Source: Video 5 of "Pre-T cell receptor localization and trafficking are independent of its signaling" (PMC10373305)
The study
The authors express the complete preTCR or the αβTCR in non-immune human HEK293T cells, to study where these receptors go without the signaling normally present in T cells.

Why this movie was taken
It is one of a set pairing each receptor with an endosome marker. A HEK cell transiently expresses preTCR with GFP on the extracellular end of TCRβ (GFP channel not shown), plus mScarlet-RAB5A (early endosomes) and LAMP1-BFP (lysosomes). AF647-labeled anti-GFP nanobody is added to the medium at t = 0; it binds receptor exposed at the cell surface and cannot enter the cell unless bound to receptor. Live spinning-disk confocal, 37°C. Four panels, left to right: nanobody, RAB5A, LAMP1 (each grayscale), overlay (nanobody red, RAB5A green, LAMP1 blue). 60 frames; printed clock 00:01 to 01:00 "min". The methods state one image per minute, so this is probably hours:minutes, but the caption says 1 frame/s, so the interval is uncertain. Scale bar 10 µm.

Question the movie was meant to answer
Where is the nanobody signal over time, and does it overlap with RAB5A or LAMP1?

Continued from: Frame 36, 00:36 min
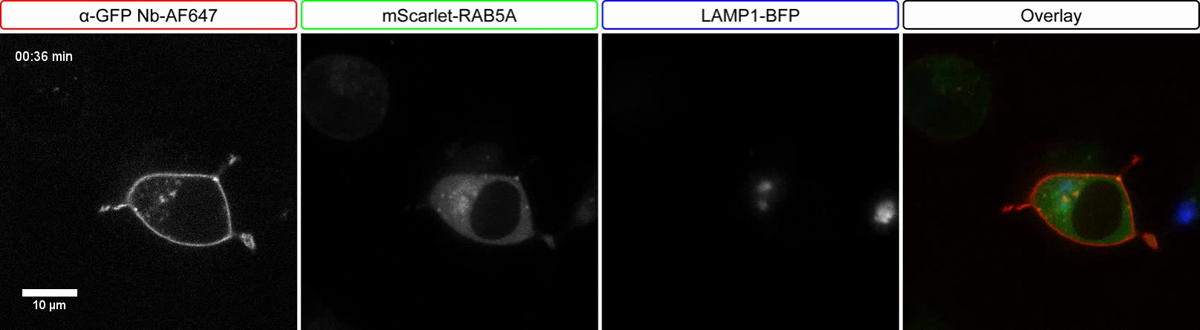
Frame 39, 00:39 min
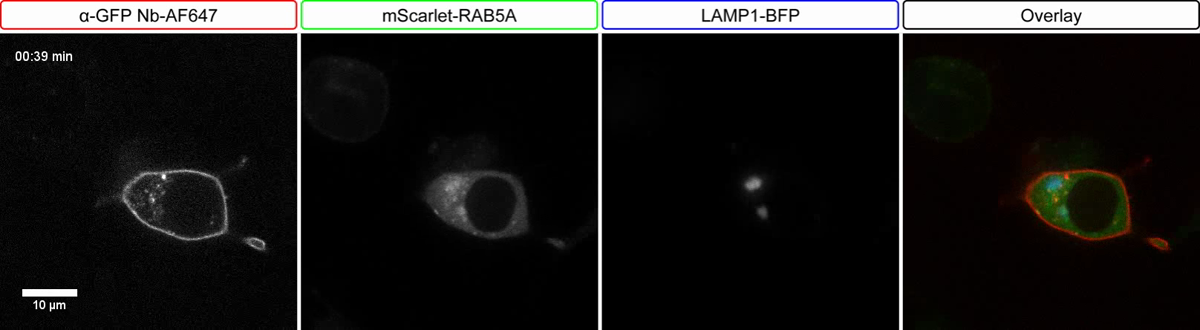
Some internalized preTCR still sits outside the RAB5A compartment. At 00:37 a bright nanobody spot near the larger LAMP1 group and another across the nucleus carry little RAB5A. A similar bright spot lies against the upper membrane at 00:38 and just inside it at 00:39, possibly the same vesicle. Without LAMP1 signal, it could be a recycling endosome or a new endocytic vesicle that has not yet acquired RAB5A; movement between channel exposures could also hide overlap. Other receptor remains in early endosomes, with double-positive spots between the LAMP1 groups at 00:37 and 00:39. Both groups are better resolved at 00:39. One small nanobody spot overlaps the nuclear-side part of the larger group, but it also carries RAB5A and the group as a whole is not enriched, so lysosomal delivery is still not evident.

The spot at the upper protrusion's base is gone by 00:37, weakening my idea of an endosome held there. The upper and neck-side protrusions fade, while the lower one's tip moves outward as its stalk leaves view, consistent with extension plus refocusing. Most receptor still lines the surface.

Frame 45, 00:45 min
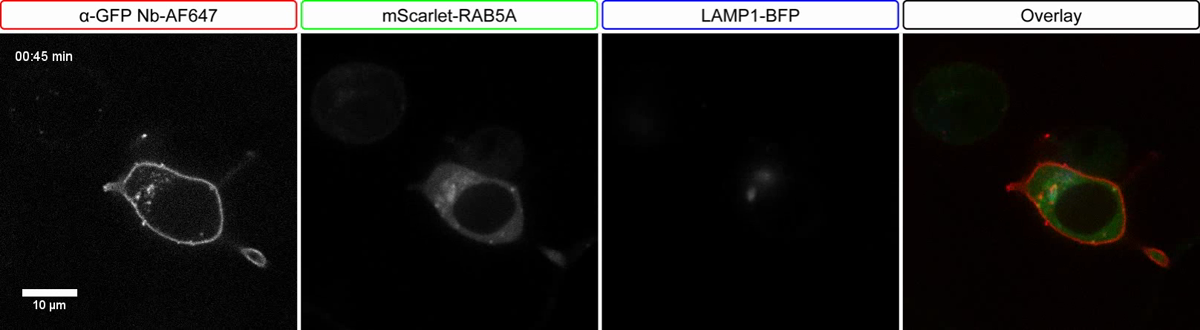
Labeled preTCR is still partly in early endosomes, some of which now make their closest contact yet with lysosomes. Double-positive spots lie between the LAMP1 groups at 00:40, fade, and return brightly beside the smaller group at 00:43. By 00:45, larger, elongated nanobody-positive structures with some RAB5A flank that group, and one partly overlaps its LAMP1 signal. Endosome clustering, fusion or a hybrid compartment could produce this. Overlap in a single image, with RAB5A still present, does not establish lysosomal delivery, and the LAMP1 groups blur and sharpen with focus.

The nanobody-rich vesicle near the upper membrane persists at 00:40. At 00:41 an equally bright, RAB5A-poor spot lies about 4 µm further toward the neck beneath the same membrane. Transport along the cell edge could link them, but they may be two vesicles.

The membrane facing the neighbour curves inward from 00:43 to 00:45 as the neighbour's profile becomes clearer, consistent with cell-cell pressure, tension or refocusing. A receptor-rich neck-side stub returns, and small surface buds appear at 00:45. A distant RAB5A-expressing cell shows faint nanobody specks and a very weak surface rim, only a few percent of this cell's, possibly from low receptor expression or nonspecific binding and uptake. Most receptor still lines the surface.

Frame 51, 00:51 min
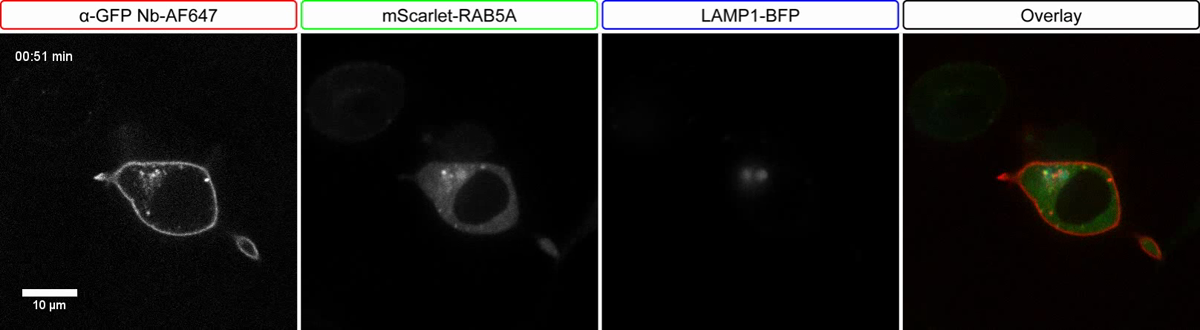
Labeled preTCR now overlaps the LAMP1 region more than before. At 00:46 a bright nanobody cluster lies directly on the LAMP1 signal, about twice as bright as the cytoplasm around it. The enrichment recurs in every image to 00:51 except 00:49, when LAMP1 is blurred. This supports my 00:45 hint of transfer toward lysosomes. RAB5A is also concentrated there, so the cluster could equally be a hybrid compartment or early endosomes packed among unresolved lysosomes.

Other receptor remains in early endosomes beside the lysosomes. A second compact cluster rich in nanobody and RAB5A stands on the neck side of the LAMP1 signal at 00:47, is several separate spots at 00:48, and is replaced by finer spots by 00:49, some of them double-positive. Brief clustering followed by splitting or dispersal along microtubules would explain this, though plane changes could contribute. Double-positive spots also occupy thin cytoplasm along the upper and lower membranes, and at 00:51 a nanobody-rich spot with little RAB5A touches the membrane near the upper free corner, possibly a new endocytic vesicle or a membrane fold.

The upper protrusion fades after 00:48 as that corner rounds, while the neck-side corner becomes drawn out at 00:51, consistent with shifting cortical tension or refocusing. Most receptor still lines the surface.

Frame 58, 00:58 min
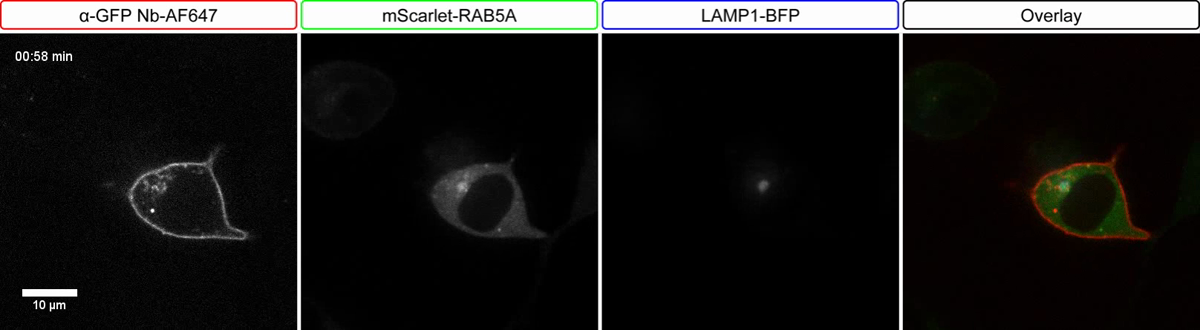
Near the end of the hour, labeled preTCR lies both in early endosomes and on the LAMP1-positive body beside the nucleus. Bright nanobody- and RAB5A-positive spots at 00:52 and 00:53 give way to smaller structures around the LAMP1 signal. At 00:56 one or two look like small rings, with nanobody along the rim. This suggests receptor on the limiting membrane of an enlarged endosome, where it could still be recycled, though the rings are near the resolution limit.

LAMP1 is mainly one compact group from 00:52, through clustering or refocusing. RAB5A overlaps it, and from 00:56 to 00:58 nanobody on it is about 1.4 times that in the crowded cytoplasm around it, partly along its rim. The transfer seen as a hint at 00:50–00:51 is therefore sustained, but limited resolution and the shared RAB5A signal leave entry into the lysosome lumen unproven. A bright nanobody spot with little RAB5A appears beside the lower part of the nucleus at 00:58, inward of a RAB5A-poor patch seen just inside the membrane at 00:56 and 00:57. It could be a new endocytic carrier moving in or a recycling vesicle.

The isolated lower process gains a stalk at 00:55 and becomes a broad, RAB5A-containing extension by 00:56, confirming its continuity with the cell. The upper protrusion returns and the membrane between them straightens, consistent with cortical tension between anchored corners, with refocusing contributing. Most receptor still lines the surface.

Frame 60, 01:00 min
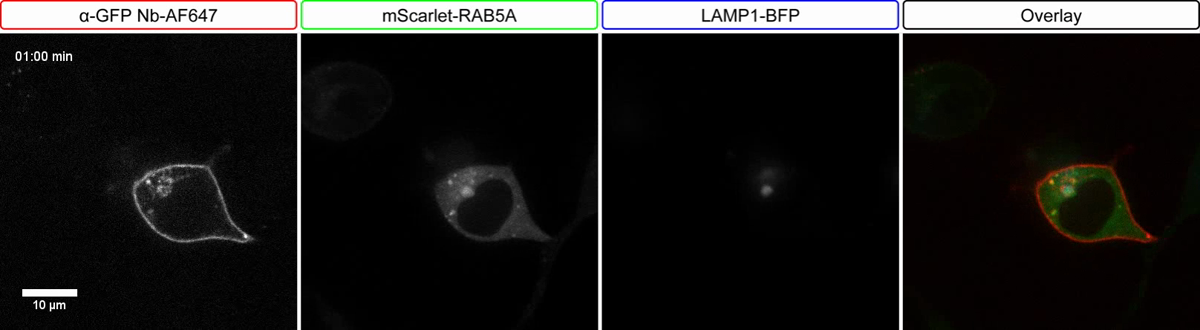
Labeled preTCR ends the recording mostly at the plasma membrane, with its internal pool in RAB5A-positive endosomes, RAB5A-poor vesicles and the LAMP1 region. The nanobody-rich, RAB5A-poor spot beside the lower part of the nucleus at 00:58 becomes an elongated or paired structure with a little RAB5A at 00:59. By 01:00 a RAB5A-rich spot with dimmer nanobody lies there. If this is one structure, an incoming vesicle may have met an early endosome or acquired RAB5A, which weakens my recycling-vesicle suggestion. Two vesicles passing through the plane could look the same.

Another double-positive endosome stands out near the neck-side membrane at 01:00, while finer nanobody structures surround the LAMP1 signal. On the brighter LAMP1 group nanobody is 1.4 to 2 times that just outside it and forms small spots around its rim. Receptor has therefore reached at least the immediate lysosome region, perhaps a hybrid or docked compartment, while delivery into the lumen remains unproven; degraded or dim cargo could be missed. A dimmer second LAMP1 group reappears, so the single group was probably partly a focal effect.

The lower protrusion narrows to a point as the adjoining membrane curves inward, consistent with cortical tension. A nanobody-bright, RAB5A-poor spot at its tip may be folded membrane or a new endocytic vesicle.

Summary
The preTCR expressed in this HEK cell reaches the plasma membrane, where nanobody binds it. Some labeled receptor then enters the cell, partly into RAB5A-positive early endosomes, consistent with constitutive endocytosis. At 00:01 nanobody outlines the surface and the interior is almost empty. Plausible RAB5A overlap begins at 00:05 and is clear in larger spots at 00:10. Internal signal relative to the surface ring rises from about 0.06 at the start to 0.2 by 00:20, 0.27 by 00:36 and 0.36 by 00:50. Focal changes prevent tracking of single vesicles, but this rise is sustained. Between 00:10 and 00:19 the endosomes and lysosomes swing together around the nucleus toward the neck side. The surface ring is brightest near 00:10 and dims by about a quarter later, through internalization, bleaching or both, yet most receptor stays there; slow uptake, recycling or continued labeling of newly delivered receptor could maintain it. The cell meanwhile remodels its receptor-coated protrusions: a branched process contacts the neighbour at 00:10, and corner protrusions dominate at 00:36 and 01:00.

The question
The movie answers this partly. Nanobody is mainly at the plasma membrane throughout, and a smaller internal pool appears within minutes. Its brighter spots usually have RAB5A within about 0.4 µm (roughly 55–80% after 00:12, against 20–35% expected from nearby positions), so some surface preTCR enters early endosomes. The many finer specks match less well, and some bright spots carry little RAB5A (00:35, 00:37–00:41, 00:58). LAMP1 overlap changes with time. Before 00:20 the LAMP1-bright region usually holds less nanobody than its surroundings, then it varies, and from 00:46 it usually holds more, up to about twofold. RAB5A is concentrated there too, so this could be transfer, a hybrid compartment or tight packing. In the companion movie of preTCR with RAB7A, nanobody clearly coincides with large RAB7A- and LAMP1-positive bodies by 00:49, which makes late transfer plausible here. One cell, one optical plane and unresolved lysosomes leave its extent open. Recycling was not measured.

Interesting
1. The endosome–lysosome cluster turns about 75° around the nucleus between 00:10 and 00:19, and the line joining the two LAMP1 groups turns with it, from side by side to one above the other. The organelles therefore move as a connected group; the nucleus or the microtubule-organizing centre may be rotating. I am confident of the turn, but not of its cause. Test with centrosome and nuclear markers in 3D, with and without dynein inhibition.

2. Some nanobody spots lack strong RAB5A, and at 00:56 nanobody appears to line small rings; by 01:00 it also dots the rim of a LAMP1-positive body. These could be recycling or maturing endosomes with receptor on the limiting membrane. Confidence is low, given resolution and possible movement between channel exposures. Test with RAB11, RAB4 and RAB7 markers in the same cell, surface-nanobody stripping and super-resolution imaging.

3. A distant RAB5A-expressing cell has a very faint nanobody rim from the first minutes, a few percent of this cell's, and internal specks that are rare before about 00:20 and common afterwards. It may express little receptor and internalize it, or bind and take up nanobody or receptor-bearing fragments nonspecifically. The specks are fairly convincing; their source is unknown. Test with receptor-negative cells, cultured alone or beside expressing cells, and a non-binding nanobody.

